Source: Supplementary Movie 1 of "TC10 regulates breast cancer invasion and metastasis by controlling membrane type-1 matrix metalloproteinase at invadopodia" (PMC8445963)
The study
The authors ask what TC10, a small GTPase related to Cdc42, does in breast cancer cells at invadopodia, the actin-rich protrusions with which these cells degrade the extracellular matrix. They use cultured cells, fluorescent protein tags, a FRET activity biosensor, depletion of TC10 and mouse tumours.

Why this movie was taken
It is part of the basic description of where TC10 is in living cells. Rat mammary adenocarcinoma MTLn3 cells express wild-type TC10 tagged with mNeonGreen and cortactin tagged with mScarlet. Left panel: cortactin (orange), whose bright spot marks the invadopodium core. Right panel: TC10 in the same field, in pseudocolour; no colour key is given, but blue appears to be low and red to white high. This is the amount of tagged TC10, not its activity. TIRF microscope, illumination depth about 360 nm from the coverslip; one frame every 10 s for 40 min (clock in h:min:s). Scale bar 2 µm.

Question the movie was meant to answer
How is TC10 distributed at and around the cortactin spot, and does this change over time?

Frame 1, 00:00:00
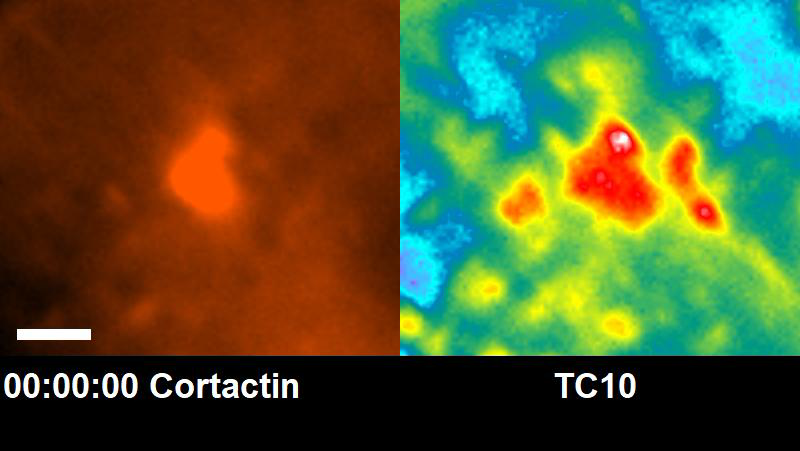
An invadopodium is a protrusion on the underside of a tumour cell, where branched actin, organised by Arp2/3, N-WASP and cortactin, pushes into the matrix while vesicles deliver proteases such as MT1-MMP. TC10 is a lipid-anchored Rho-family GTPase that cycles between GTP- and GDP-bound forms. In neuronal cells it sits on plasma membrane and on Rab11-containing vesicles and promotes exocytosis, apparently when GTP hydrolysis releases the exocyst subunit Exo70 [PMC3817099], so it could plausibly help deliver cargo here. The movie asks whether TC10 stays in the core, surrounds it, or comes and goes. It reports protein amount near the coverslip, not GTP loading, and shows no matrix degradation.

At the start, this MTLn3 cell already has an assembled core: cortactin is concentrated in one two-lobed spot roughly 2 µm across, well above the diffuse pool. Its display is saturated over the core, so the core's outline can be followed but not its cortactin amount. TC10 is enriched over the same area but not evenly, peaking in a small focus at the narrower lobe and extending slightly beyond the cortactin edge. Separate TC10 patches flank the core within about 2–3 µm. The patch beside the broader lobe already has faint cortactin with it, while the pair on the other side has none, and fainter TC10 puncta lie farther away. These are probably vesicles or membrane clusters near the surface, though locally closer or folded membrane would also brighten TIRF signal. One frame cannot show whether they exchange with the core.

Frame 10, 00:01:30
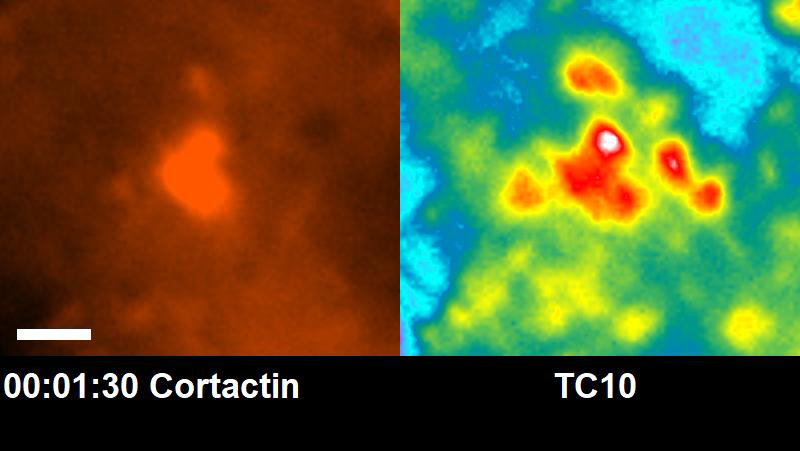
The core is holding steady while TC10 around and within it is redistributed. Cortactin keeps its two-lobed outline, drifting only slightly, so the actin scaffold is probably maintained by balanced turnover. TC10 keeps its strongest focus at the narrower lobe throughout, whereas weaker peaks elsewhere in the core shift between frames. A fixed focus with changing surroundings suggests local retention or repeated delivery, but steady intensity cannot separate these.

The clearest change is just beyond the narrower lobe, where a TC10 patch less than 2 µm from the focus strengthens, mostly after about one minute. A faint cortactin streak there thickens into a spot at nearly the same place. It could be a small actin assembly, or membrane moving closer to the coverslip and brightening both proteins. The patch beside the broader lobe also gains a clearer cortactin spot, so more than one flanking membrane may carry a little actin.

The neighbouring pair of patches stays distinct but joined by weaker TC10, and the brighter peak alternates between the two, more like linked or touching compartments than vesicles in directed transport. None visibly fuses with the core.

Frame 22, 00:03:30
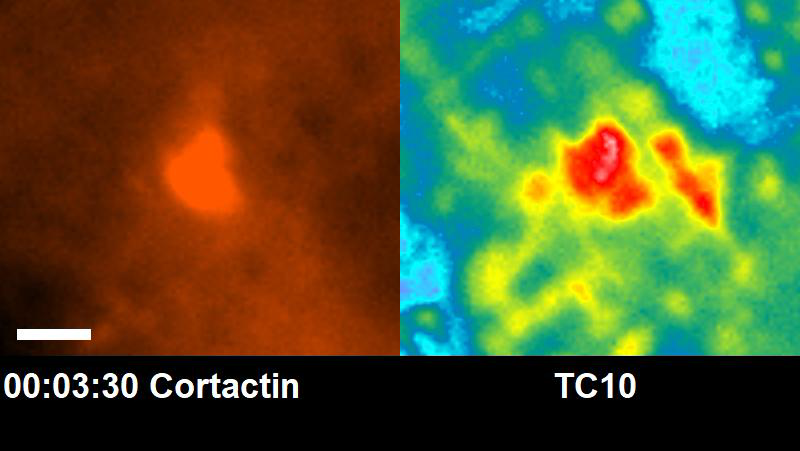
TC10-bearing membranes are being remodelled beside a stable core. Two neighbouring flanking patches, so far linked only by weaker signal, join within the first 20 s into one rod about 2.5 µm long, which persists alongside the core without touching it. The rod has no matching cortactin structure and its brightest point shifts along it, so it is probably a tubular endosome or membrane fold. The patches may have fused, or a connecting tubule may have entered the TIRF field.

The patch beyond the narrower lobe fades over about a minute, with its faint cortactin partner, so that site was transient. Loss of both proteins fits disassembly or membrane lifting from the coverslip; nothing shows TC10 passing from it into the core.

Within the core, TC10's narrow focus persists until a second peak strengthens nearer the centre, and by 00:03:30 the two form a band. Cortactin changes only slightly in outline, so TC10 apparently redistributes without major rebuilding of the actin scaffold.

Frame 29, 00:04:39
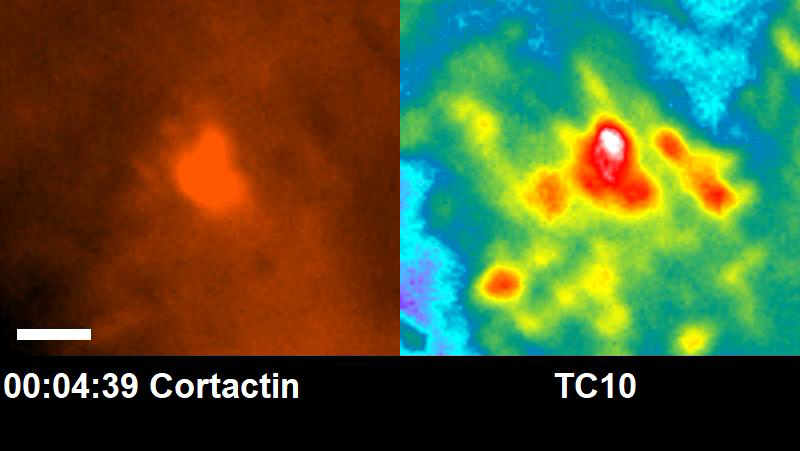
TC10 is re-concentrating at the narrower lobe of the core. The band breaks up and partly re-forms, and then, in the last 20 s or so, the strong TC10 focus there spreads to its largest extent yet. Whether cortactin rises with it cannot be read, because its display is saturated, but its outline does not expand to match. Its broader lobe loses some of its shoulder on the side away from the rod, and TC10 narrows there too, suggesting slight trimming of the actin scaffold and its membrane. Local delivery, retention or membrane moving closer to the coverslip could explain the focus.

The rod is less unified than I suggested: it thins into two bodies by 00:04:00, and they stay joined only by weaker, fluctuating signal, which fits compartments linked by a dynamic tubule. A small punctum beside its far end at 00:04:20 is gone 10 s later, when that end stretches toward its position. Fusion is possible, but so is movement out of the TIRF field.

About 4 µm from the core, diffuse TC10 gives way to a compact focus without a clear cortactin partner, probably a clustered or newly docked endosome. No flanking compartment visibly merges with the core.

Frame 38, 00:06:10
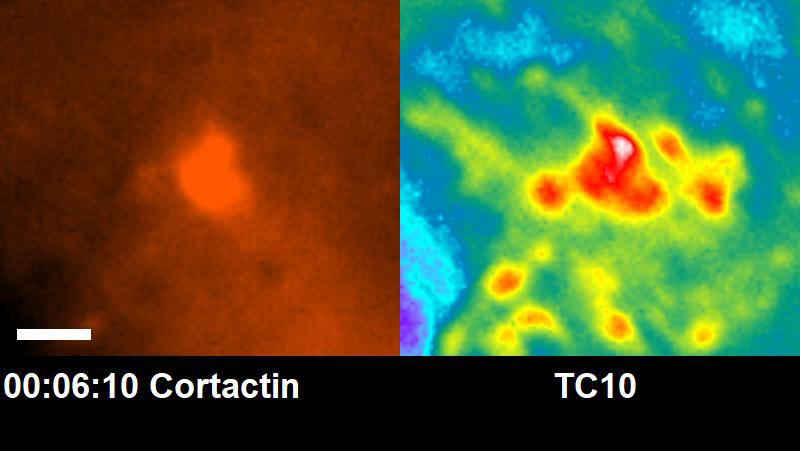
The core keeps its cortactin outline while its TC10 peak weakens and partly recovers, so TC10 concentration there fluctuates within about a minute without visible rebuilding of the actin scaffold's shape. The focus at the narrower lobe stays high to 00:05:00, drops by 00:05:10 and rebuilds by 00:06:00, below its earlier maximum and about 0.2 µm nearer the rod. TC10 also forms a pointed extension at that lobe's tip. Exchange with nearby membrane, or membrane shifting within the TIRF field, could explain this.

The rod's connection thins again by 00:05:40, leaving two bodies joined only by weak signal, which supports linked compartments over one stable tubule. On the core's opposite side, the flanking patch becomes rounder and brighter, and the faint cortactin beside it persists, so this compartment probably keeps a small actin partner.

About 4 µm from the core, diffuse TC10 resolves into several compact puncta and a short arc, probably endosomes gathering or entering the TIRF field. None visibly travels into the core.

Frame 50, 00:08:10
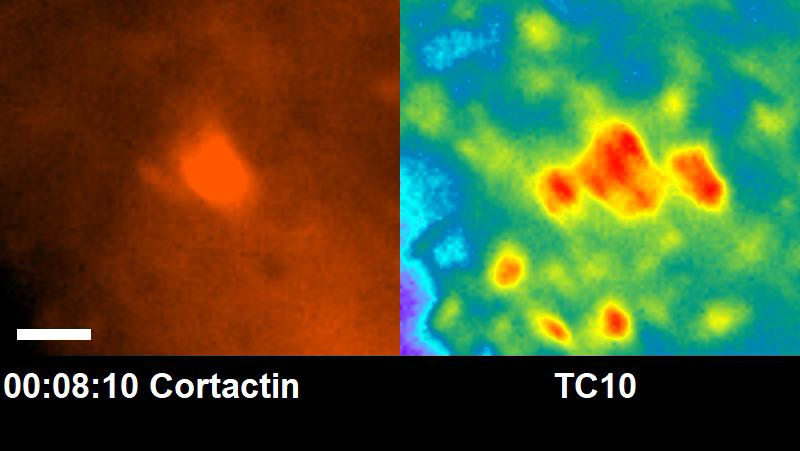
The core is losing its concentrated TC10, this time with a modest change in its actin scaffold. The focus at the narrower lobe stays strong to 00:06:50, when a second peak brightens nearer the centre. Both fade over about the next minute, leaving weaker, broader TC10 enrichment. Cortactin's outline at that lobe also shrinks and tapers by 00:08:10, while the broader lobe persists. Nearby TC10 puncta remain bright, so bleaching or overall focus drift is unlikely. TC10 probably disperses, is internalised, or lifts with membrane as actin there shrinks.

The rod's two bodies rejoin by 00:06:50, but its end nearest the narrower lobe then fades, and from 00:07:39 a punctum lies separate there beside a shorter rod. This suggests tubule fission, although the fading means the punctum could also have arrived separately. It then disappears from that position; a fainter spot farther out could be the same compartment.

On the core's opposite side, TC10 temporarily bridges core and flanking patch, with a faint cortactin streak beside the patch. The patch becomes more distinct again, so exchange is possible but fusion is not shown.

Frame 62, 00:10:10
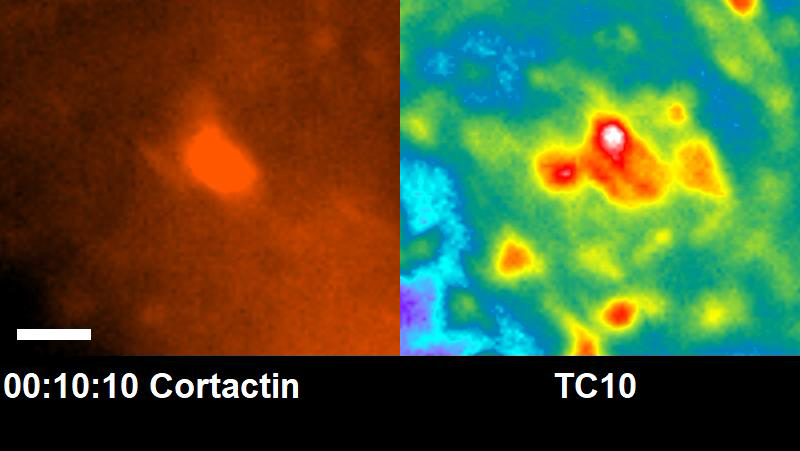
The core rebuilds its TC10 focus within 20 s, so the loss was a brief dip rather than lasting dispersal. By 00:08:30 a sharp peak is back at the narrower lobe. It settles nearer the tip by 00:08:50 and then stays bright and compact to 00:10:10. Cortactin's outline there remains tapered and does not recover its earlier width, so TC10 can concentrate again without regrowth of the actin scaffold's shape; the amount of cortactin inside cannot be read from the saturated display. Repeated membrane delivery or trapping at one site is plausible, though a fold moving closer to the coverslip could look the same.

The flanking patch opposite the rod also concentrates TC10, peaking near 00:09:10 and then weakening. Weaker TC10 links it to the core, but no transfer is resolved.

The rod holds until 00:09:30, rounds up near the core by 00:09:50, then turns dimmer and broader, suggesting that this compartment disperses or leaves the TIRF field. At the probable cell margin, the TC10-poor zone widens around an isolated punctum, probably as membrane thins or lifts.

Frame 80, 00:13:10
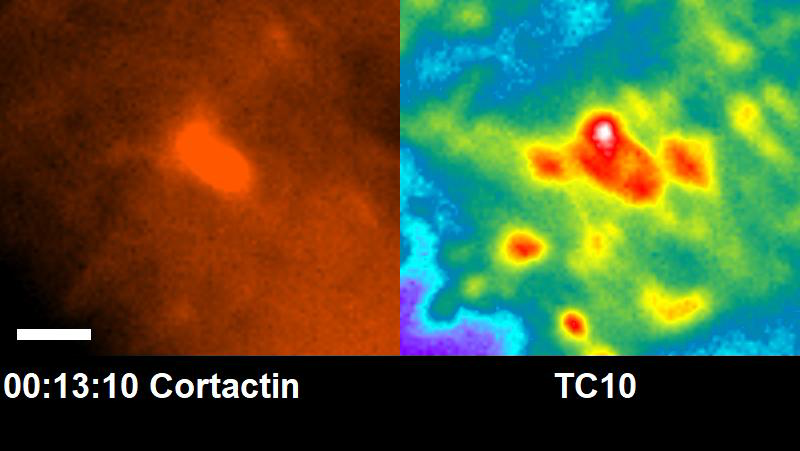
The core keeps its TC10 focus at the narrower lobe for the full three minutes, but the focus is not constant. It eases from about 00:10:20, recovers by 00:11:10 while lengthening toward the core's centre, reaches its largest extent so far near 00:12:30, and shrinks to about half of that by 00:13:10. Retention with varying resupply at one site would fit. A second peak in the broader lobe at 00:11:40 is brief, while the cortactin outline changes little.

On the side opposite the rod's site, the flanking patch gains TC10 until 00:11:40 as a cortactin streak beside it sharpens, then both weaken. This may be a small actin assembly on TC10-rich membrane, or membrane nearing the coverslip. About 4 µm beyond the narrower lobe, by contrast, a compact cortactin spot brightens near 00:11:20 to 00:11:40 over only ordinary TC10 levels, so local actin assembly does not always bring a TC10 focus.

The rod's remnant condenses into a compact body by 00:11:10 and persists, so the dispersal I suggested was temporary.

Farther out, one punctum extends a tail toward the cell margin; a bead forms at its tip by 00:12:40 and lies apart by 00:13:10. This probably reflects endosomal tubule fission, though a connection may have left the TIRF field.

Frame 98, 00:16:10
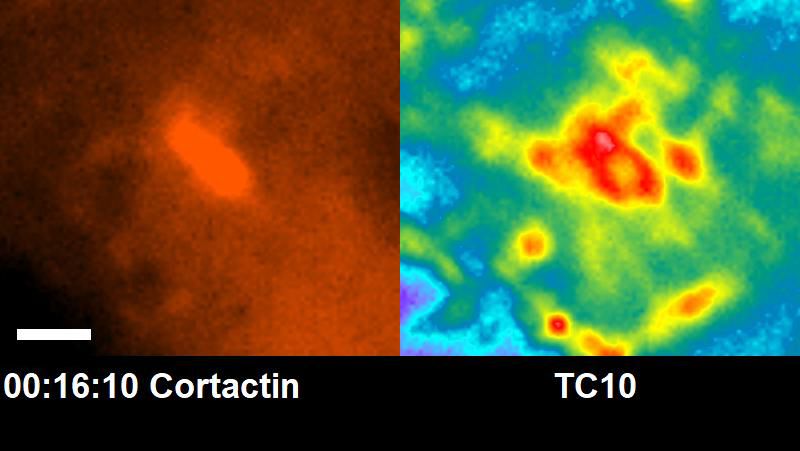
The core is shifting from one TC10 hotspot toward a more peripheral TC10 distribution. Within about a minute TC10 thins out in the middle of the broader lobe, leaving a ring roughly 1 µm across that persists to 00:16:10. Its TC10-poor centre sits over the middle of the cortactin lobe; whether cortactin dips there too cannot be seen, because its display is saturated. TC10 membrane probably wraps the actin core there, with little in its centre; removal of TC10 from the middle, or central membrane lifting from the coverslip, could also explain it. The focus at the narrower lobe stays in place but weakens after 00:13:40, shifting slightly toward the ring, as cortactin's outline there slims.

From 00:14:10 a TC10-rich arm also extends outward from this lobe on the rod's side. Cortactin forms only a faint halo at its base and no distinct branch, so it is probably membrane with little actin rather than new core. The rod's remnant brightens at 00:14:40, then shrinks without merging. The bead shed toward the margin fades by 00:14:10.

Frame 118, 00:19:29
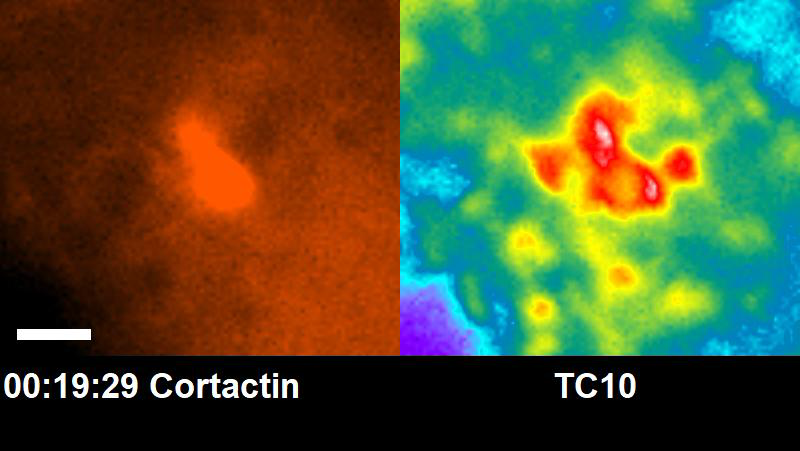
The core first strengthens its TC10 hotspot, then divides its TC10 between that lobe and the ring. TC10 at the narrower lobe recovers to a strong, broad peak by 00:18:20, so the weakening I described was temporary. By 00:19:29 this peak is smaller again and drawn out along the lobe, while a second has risen since about 00:18:59 on the ring's outer side, toward the rod's remnant. TC10 could have moved along the core, but separate loss and delivery would look the same. The remnant stays separate, so transfer from it is not shown.

The ring's TC10-poorer centre persists as cortactin in the broader lobe becomes wider and rounder and the narrower lobe stays slim. Actin is probably being reorganised toward the broader lobe, with TC10 membrane collecting around it; membrane folding near the coverslip could contribute.

The arm from the narrower lobe shortens and fades, consistent with transient membrane rather than new core. The opposite flanking patch stretches and brightens until about 00:17:50, then shortens. Near the margin, the bright punctum dims by 00:17:50, while a new punctum appears between core and margin by 00:18:59, suggesting ongoing endosome turnover or movement through the TIRF field.

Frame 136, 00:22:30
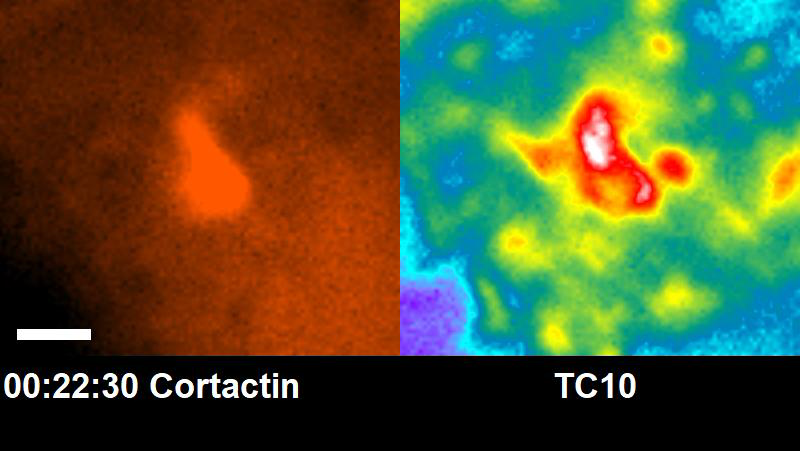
The core is loading more TC10 at its narrower lobe while keeping the arrangement around the broader one. The hotspot enlarges over two minutes and by 00:22:00 forms an elongated plateau about 1.6 µm long, the most extensive TC10 hotspot so far, then contracts slightly toward the ring. The ring's second peak persists, strongest near 00:21:30. With the TC10-poorer centre still present, TC10 now forms a crescent along the side facing the rod's remnant.

Cortactin in the broader lobe spreads the opposite way by 00:21:00, so TC10 and the actin outline are not growing on the same side. TC10-rich membrane is probably accumulating along one flank, by delivery, trapping or closer apposition to the coverslip. A faint cortactin streak also extends from the narrower lobe's tip from about 00:20:30, over only diffuse TC10, possibly a small actin extension.

The remnant stays a compact, distinct body. Slightly stronger TC10 bridges it to the ring near 00:20:00 and 00:21:40, each time briefly, so close contact is possible but supply from it is not shown. The opposite flanking patch dims and tapers, while another TC10 compartment appears nearly 5 µm from the core and grows without approaching it.

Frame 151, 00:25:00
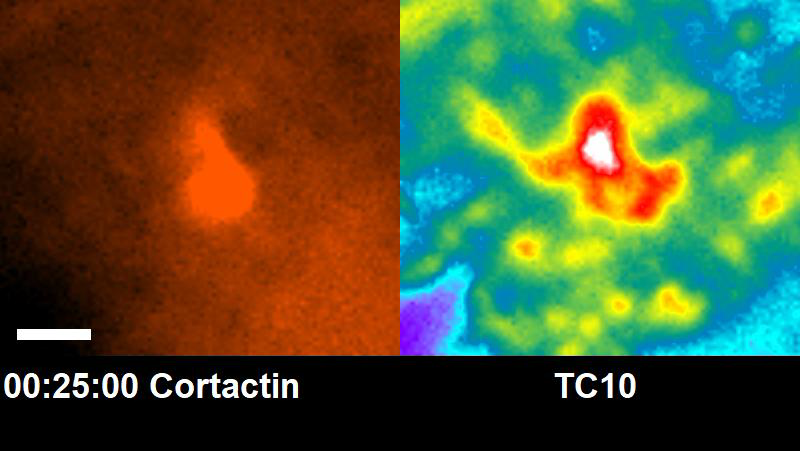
The core makes lasting contact with the rod's remnant, which loses its visible separation from the ring. The gap narrows from about 00:23:20 and closes by 00:24:40, and by 00:25:00 TC10 runs continuously from ring to remnant. Membrane fusion or tethering is possible, but so is close apposition below optical resolution, since the broader cortactin lobe also shifts slightly that way. The ring's second peak weakens as they join, so the contact brings no visible TC10 boost there; TC10 may instead spread into the joined membrane.

The narrower lobe's hotspot shortens from about 1.4 to 1.1 µm, toward the ring, without losing its strongest signal, as cortactin there slims and the broader lobe rounds up. TC10 thus packs more tightly near the junction between lobes.

The opposite flanking patch extends outward by 00:23:20 into an arm several micrometres long, still linked to the core and without a clear cortactin partner, so it is probably a membrane tubule or fold. Farther out, a punctum brightens at 00:23:20 and fades within about a minute, consistent with brief vesicle docking, exocytosis or departure.

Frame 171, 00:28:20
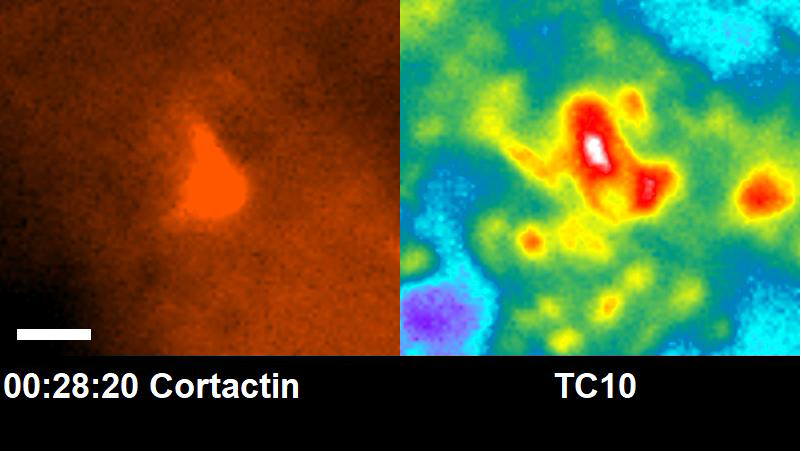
The core and the rod's remnant stay joined, and their shared membrane now gains TC10. From 00:26:10 a peak condenses in this joined body, strong near 00:27:00 and again near 00:28:10, so the absence of a boost I noted at first contact was only temporary. The narrower lobe's hotspot narrows and dims to its lowest at about 00:27:30, then partly recovers. TC10 could be moving along the shared membrane, but separate delivery or membrane height changes would look similar.

A TC10 punctum also emerges beside the narrower lobe from 00:25:29, brightens until 00:27:10 and then fades, without visibly feeding the hotspot. The compartment over 4 µm away enlarges and brightens but its centre does not approach, so it is probably collecting membrane locally.

Cortactin's broader lobe becomes more triangular, with a small corner spreading away from the remnant by 00:27:50, where TC10 is only weak. Actin remodelling and TC10 accumulation thus again favour different sides. The opposite arm's outer part disperses by 00:26:40, leaving a thin stub, which fits a transient tubule or fold.

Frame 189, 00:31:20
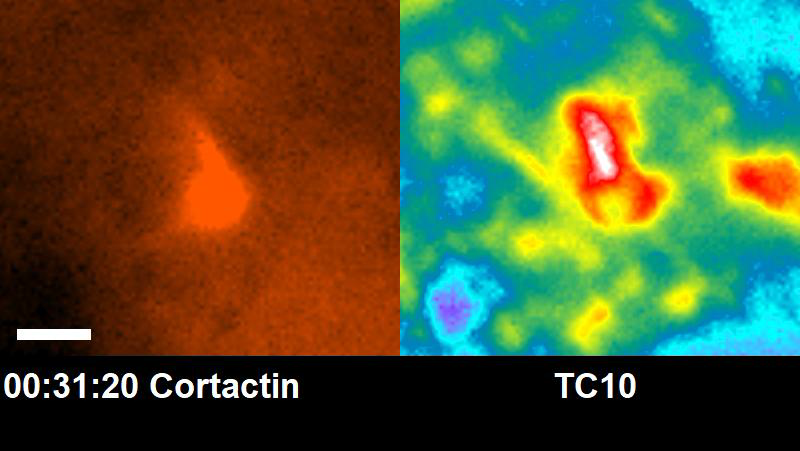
The core is reloading TC10 along its narrower lobe. The hotspot lengthens from about 1 µm to nearly 2 µm within the first minute and then holds, while the peak in the membrane joined to the rod's remnant declines. This reverses the last interval's pattern, so TC10 may exchange along continuous membrane, although independent delivery and loss, or membrane height changes, would look similar. The ring around the TC10-poorer centre also becomes more even, and cortactin's outline again changes little, apart from the broader lobe's outer corner softening and a faint streak appearing there by 00:31:20.

The punctum beside the narrower lobe, which I described as fading, instead becomes a shoulder continuous with the core by about 00:29:50. Its joining coincides with the hotspot's growth, so a contribution is possible, but fusion is not resolved.

On the opposite side, the arm becomes a dimmer, thinner, straight strand, with a separate punctum beyond its outer end by 00:30:20. This supports a membrane tubule, possibly undergoing fission. The distant compartment elongates without approaching the core. At the margin, the TC10-poor zone that had widened earlier now shrinks to less than half its area, with diffuse cortactin rising slightly there, so the cell is probably spreading or settling back onto the coverslip.

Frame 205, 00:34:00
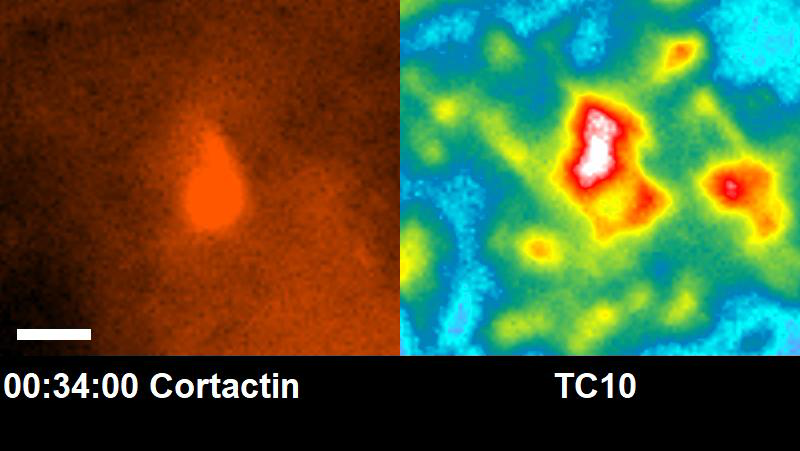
The core holds its TC10 load at the narrower lobe while redistributing it. The hotspot brightens and becomes shorter and wider by about 00:32:30, eases near 00:33:00, then strengthens again into a plateau along the lobe by 00:34:00, brightest near the junction between lobes. Around the broader lobe, the ring loses definition because its rim dims, while its centre stays TC10-poor. Membrane around the actin core may be losing TC10 or lifting slightly from the coverslip. Cortactin loses its outer corner and streak and rounds into a teardrop, so that actin extension was transient.

The distant compartment does approach now: its near edge advances about 0.7 µm, cutting the gap to the core by about a third, and its far side draws out a second lobe by 00:33:30. This fits a mobile, remodelling endosome, but it makes no contact.

Beyond the narrower lobe, beside another TC10-poor area, a TC10 punctum appears by 00:32:40, several are present by 00:33:10, and a thin strand reaches the distant compartment by 00:34:00. These are probably endosomal carriers and a tubule, although their individual paths cannot be followed. On the core's other side, the TC10-poor zone at the margin almost disappears, as the cell continues to cover or re-approach the coverslip there.

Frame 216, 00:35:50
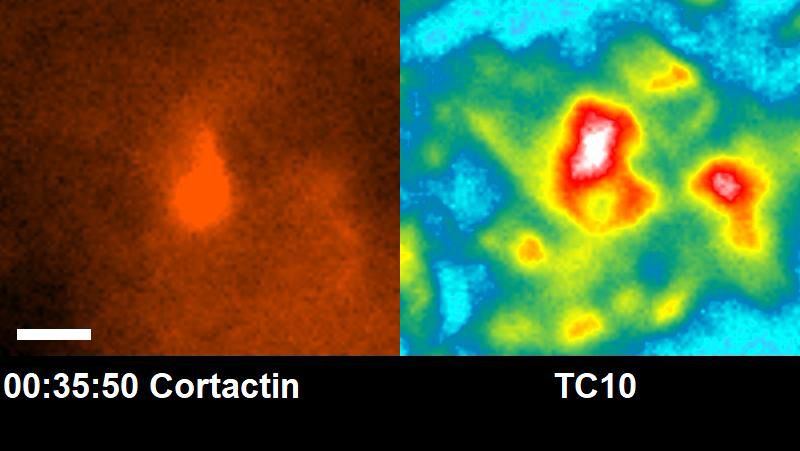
The core keeps its TC10 load at the narrower lobe while the membranes beyond it remodel within tens of seconds. The outer part of the hotspot weakens by 00:34:39, the signal holds near the lobe junction, and it spreads outward again by 00:35:50, without a matching change in cortactin's outline. TC10 also sharpens the ring again as its rim brightens around the still TC10-poor centre. The ring and the cortactin lobe shift together by about 0.3 µm, which supports membrane organised around the actin core.

Beyond the narrower lobe, a TC10 punctum becomes two bodies, then a curved strand reaching the distant compartment by 00:35:10, and by 00:35:30 two compact puncta with the strand gone. This fits a short-lived endosomal tubule, although it could have left the TIRF field. The distant compartment nearly splits at 00:34:39, rejoins, then concentrates TC10; transfer through the strand is possible but unproven. It keeps moving toward the core's position, but the core shifts the same way, so the gap stays similar. A faint cortactin streak lies along its tail, possibly actin shaping it.

